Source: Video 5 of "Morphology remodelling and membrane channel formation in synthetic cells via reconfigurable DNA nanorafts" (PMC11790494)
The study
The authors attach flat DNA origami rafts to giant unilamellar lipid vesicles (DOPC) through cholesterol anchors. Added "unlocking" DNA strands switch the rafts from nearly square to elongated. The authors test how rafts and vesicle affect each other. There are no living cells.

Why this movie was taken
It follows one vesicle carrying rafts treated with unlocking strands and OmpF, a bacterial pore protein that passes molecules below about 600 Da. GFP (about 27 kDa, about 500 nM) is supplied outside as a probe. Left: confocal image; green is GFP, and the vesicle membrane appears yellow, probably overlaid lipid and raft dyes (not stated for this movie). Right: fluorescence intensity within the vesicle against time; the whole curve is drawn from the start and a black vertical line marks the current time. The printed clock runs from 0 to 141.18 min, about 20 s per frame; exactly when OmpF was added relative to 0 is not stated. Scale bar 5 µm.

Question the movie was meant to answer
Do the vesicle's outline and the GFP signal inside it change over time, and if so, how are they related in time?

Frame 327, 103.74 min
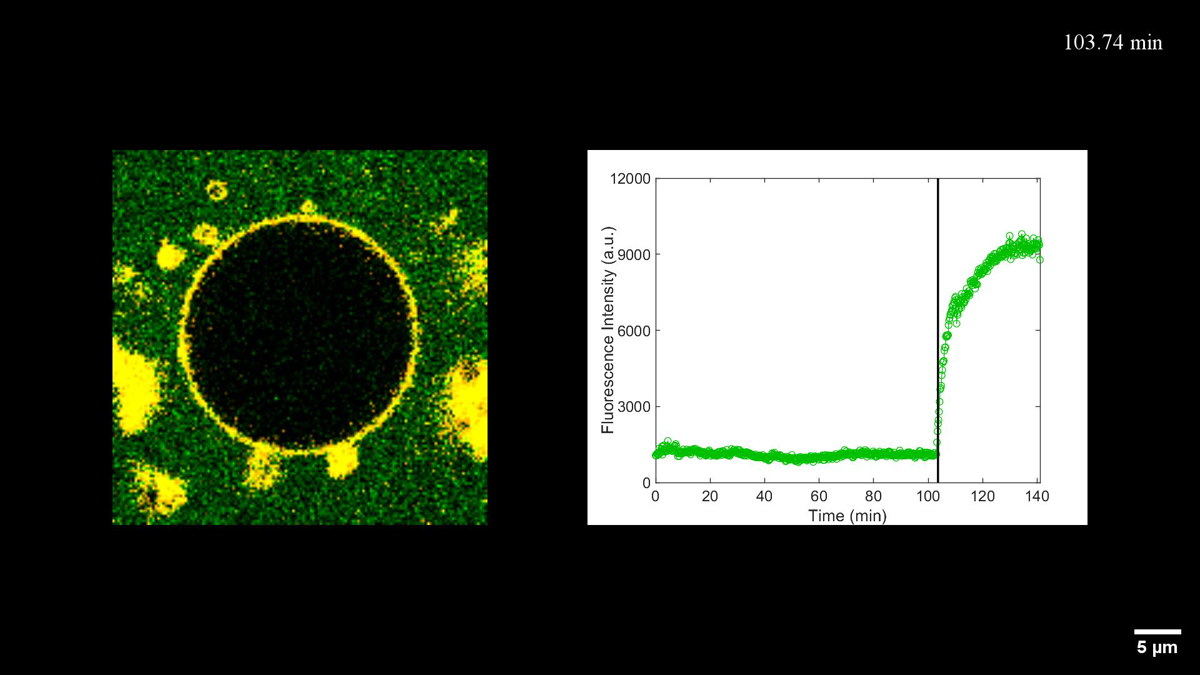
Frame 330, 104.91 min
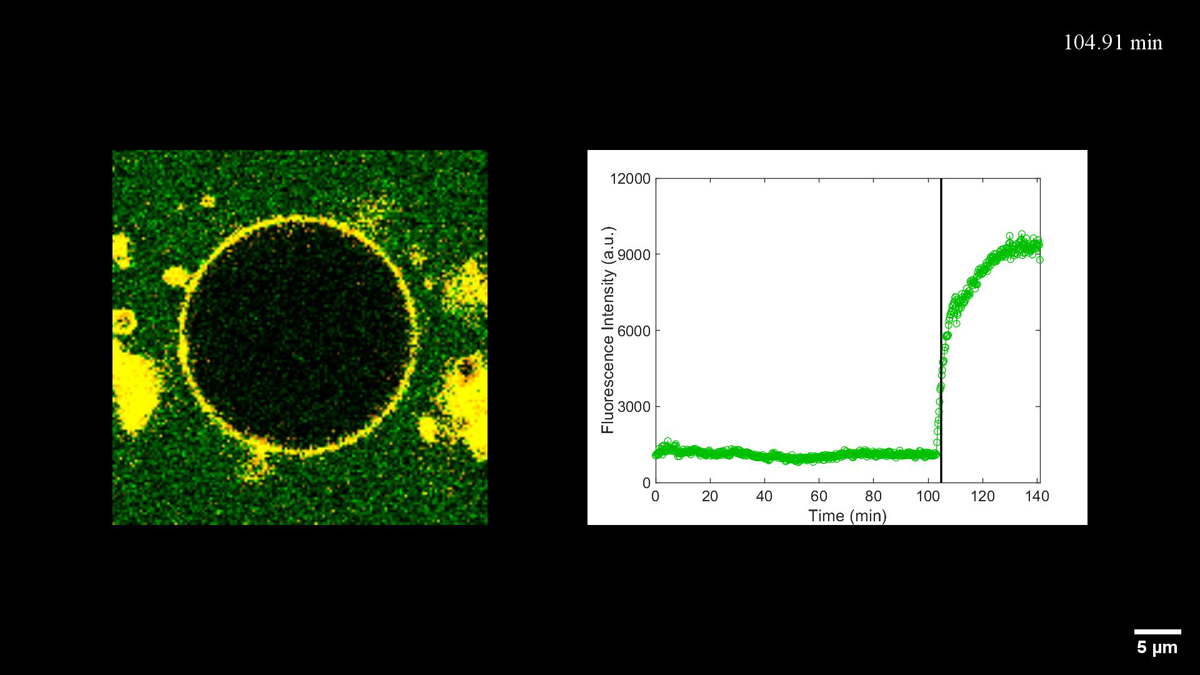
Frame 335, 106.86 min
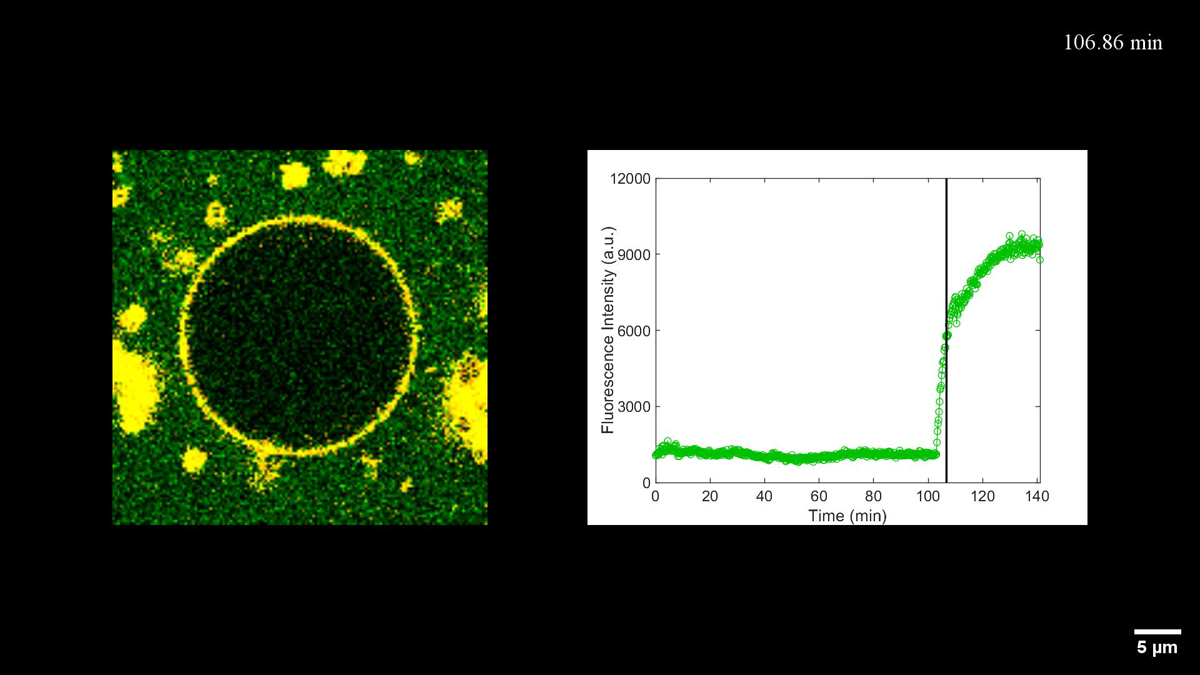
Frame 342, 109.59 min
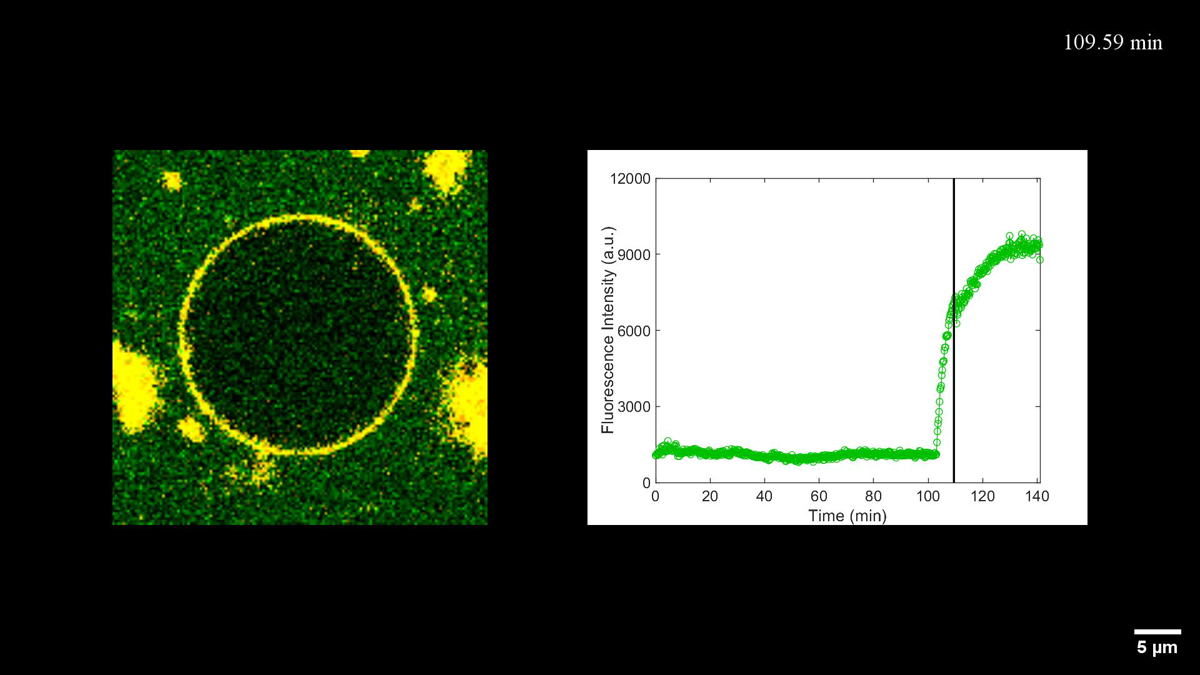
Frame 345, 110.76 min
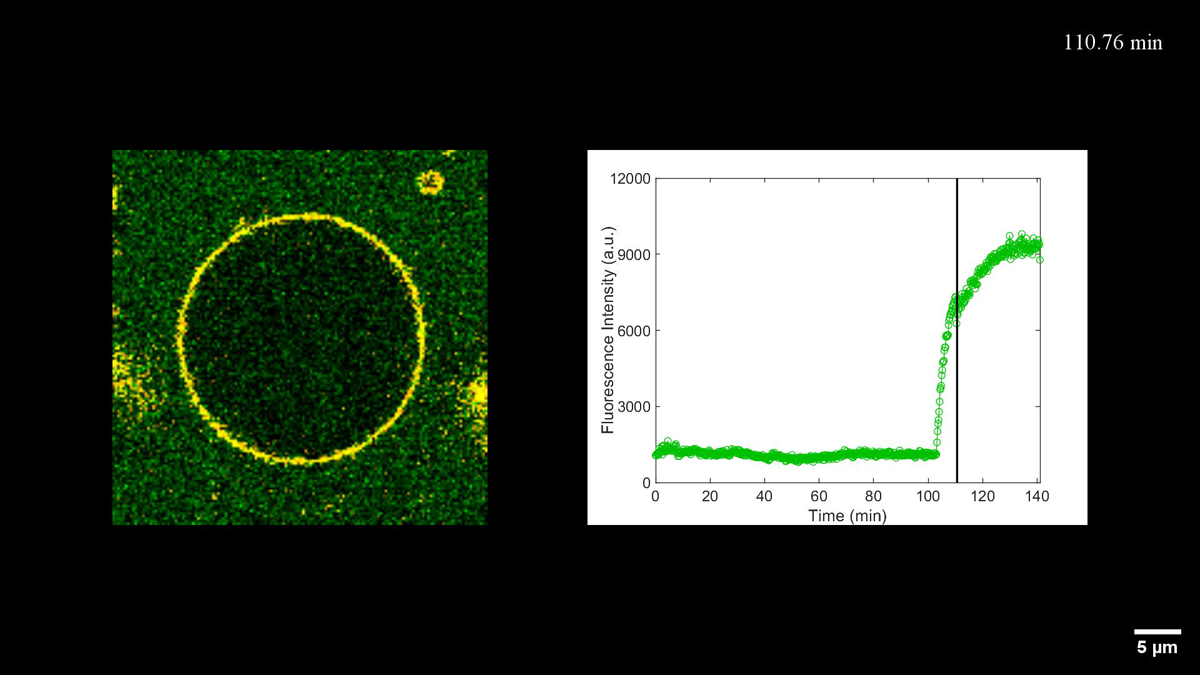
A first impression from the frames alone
A protein too large for OmpF fills an intact vesicle through openings that last at least 25 min. Seen: the lumen brightens evenly from about 103 min and the trace climbs from about 1,100 to about 9,300 a.u. by about 130 min, while the vesicle stays closed and nearly round. Known: OmpF passes only about 600 Da, GFP is about 27 kDa, and tension pores in plain fluid bilayers usually reseal within seconds. Inference: openings wider than OmpF formed and were kept open or reopened repeatedly. Elongated rafts lining or bridging the pore rims, perhaps together with OmpF, are the leading candidates. No pore is visible.

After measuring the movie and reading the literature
Vesicle suddenly leaks, then stays open to GFP
In this one vesicle, after it has rounded up, the wall abruptly becomes permeable to a protein too big for the added bacterial pore and stays so for tens of minutes, which is the source paper's own headline result.

What could not be tested comes first: no pore is visible, the movie has no control without rafts, and only one vesicle is followed. Cause and mechanism therefore rest on the paper's other experiments.

The observation holds in 1 of 1 vesicle. The lumen is dark until frame 325 (102.96 min), starts to brighten in the next frame and fills evenly until it nearly matches the outside. The in/out ratio goes from 0 to 0.53 in seven minutes and to about 0.9 by the end. The shoulder in the printed curve near 110 min is a focus or acquisition jump: outline +4.4%, background -14%, ratio continuous. The rate is highest at once and falls later.

That openings wider than OmpF stay available for about 25 minutes is supported, and it is the paper's headline. The authors plot it in Fig. 3b, call the channels not transient, size them with dextrans, show efflux (Fig. S42), and show that relocked rafts keep GFP out in 91 vesicles (Fig. S43). Square or pre-elongated rafts with OmpF let no GFP in. In Video 6b I measured refilling from 37 to 87 units, and none in 6a, one vesicle each. The refilling starts slowly and does not give one firm time constant. Raft-lined rims remain an inference. Reopening slower than about 1.6 min is disfavoured for the first seven minutes by an injected-staircase test; later, or for faster events, the test lacks power.

One detail appears unreported. In the step when GFP first enters, the imaged radius drops 1.8%; none of 273 comparable steps reaches half of that. I first took this for a burst, as in osmotic lysis. A check weakens that: after refocusing at frame 345 the radius is 122.5 px, larger than the 120.2 px before the drop, so the slice was probably off the equator and a vertical shift of about 1 um would give the same change. The membrane line also broadened slightly. Steady background argues against the focal plane moving, not against the vesicle moving. So an abrupt mechanical event coincides with opening in 1 of 1 vesicle; shrinkage and burst are unproven. Full height stacks of many vesicles at onset would decide.

As submitted, the finding is real and already published in its source. I score it low.

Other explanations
1. Detergent or stress leakiness not lined by rafts (about 20%). For: octyl-POE comes with OmpF; charged vesicles keep pores over 13 nm without scaffold. Against: OmpF with other raft states gives no GFP entry and relocking closes. Octyl-POE alone was tested only for shape (Fig. S34). 
2. Many tension pores opening and resealing (about 10%). Against: filling to 110 min is smooth, residual SD 0.005, versus 0.032 when 1.6-min stairs are injected; after 110.7 min the test is weak (0.010 versus 0.016). Faster reopening than about 1.6 min is not excluded. 
3. Small fluorescent GFP fragments through OmpF (below 3%). Against: dark lumen for 100 min, dark lumens in Fig. S33, 20-70 kDa dextran enters. 
4. Filling as display or focus artefact (below 2%): focus explains the kink, not the filling. 
5. For the radius step only: the vesicle moved about 1 um vertically relative to the slice (about 50%). For: 122.5 px radius after refocusing, slight line broadening, sideways shift. Outside green (-1.1% in that step, -0.4% in medians) argues against the focal plane moving, since focus jumps elsewhere predict about +8%, but it cannot detect the vesicle moving.

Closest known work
PMC11790494 (opened): same vesicle, result and explanation; nothing of the submitted finding is left as new. PMC6906287 (opened, passages): designed 9 nm DNA pore fills giant vesicles with 40 kDa, not 500 kDa, dextran; here the rafts do not span the membrane by design. PMC8188222 (opened, passages): electroporated charged vesicles keep pores over 13 nm for minutes, without DNA or porin. PMC4197780 (opened, passages): osmotic bursts with radius loss, pore reseals within 1 s. Left over: only the coincidence of a radius step with entry, in one vesicle.

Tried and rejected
Reading the kink at 110 min as a second phase: rejected, focus or acquisition jump. My earlier estimate that the radius step is a 5-6% volume loss: withdrawn, since the larger radius after refocusing shows the slice was probably off-equator. Thresholded circularity was too noisy (0.35-0.6), replaced by a ray-traced contour. Calibrated digitising of the plot not completed. First script failed. Pre-onset swelling as proof of tension: radius trend only +0.036 px/min from 80 to 103 min, and radius fell between about 60 and 70 min without leakage.

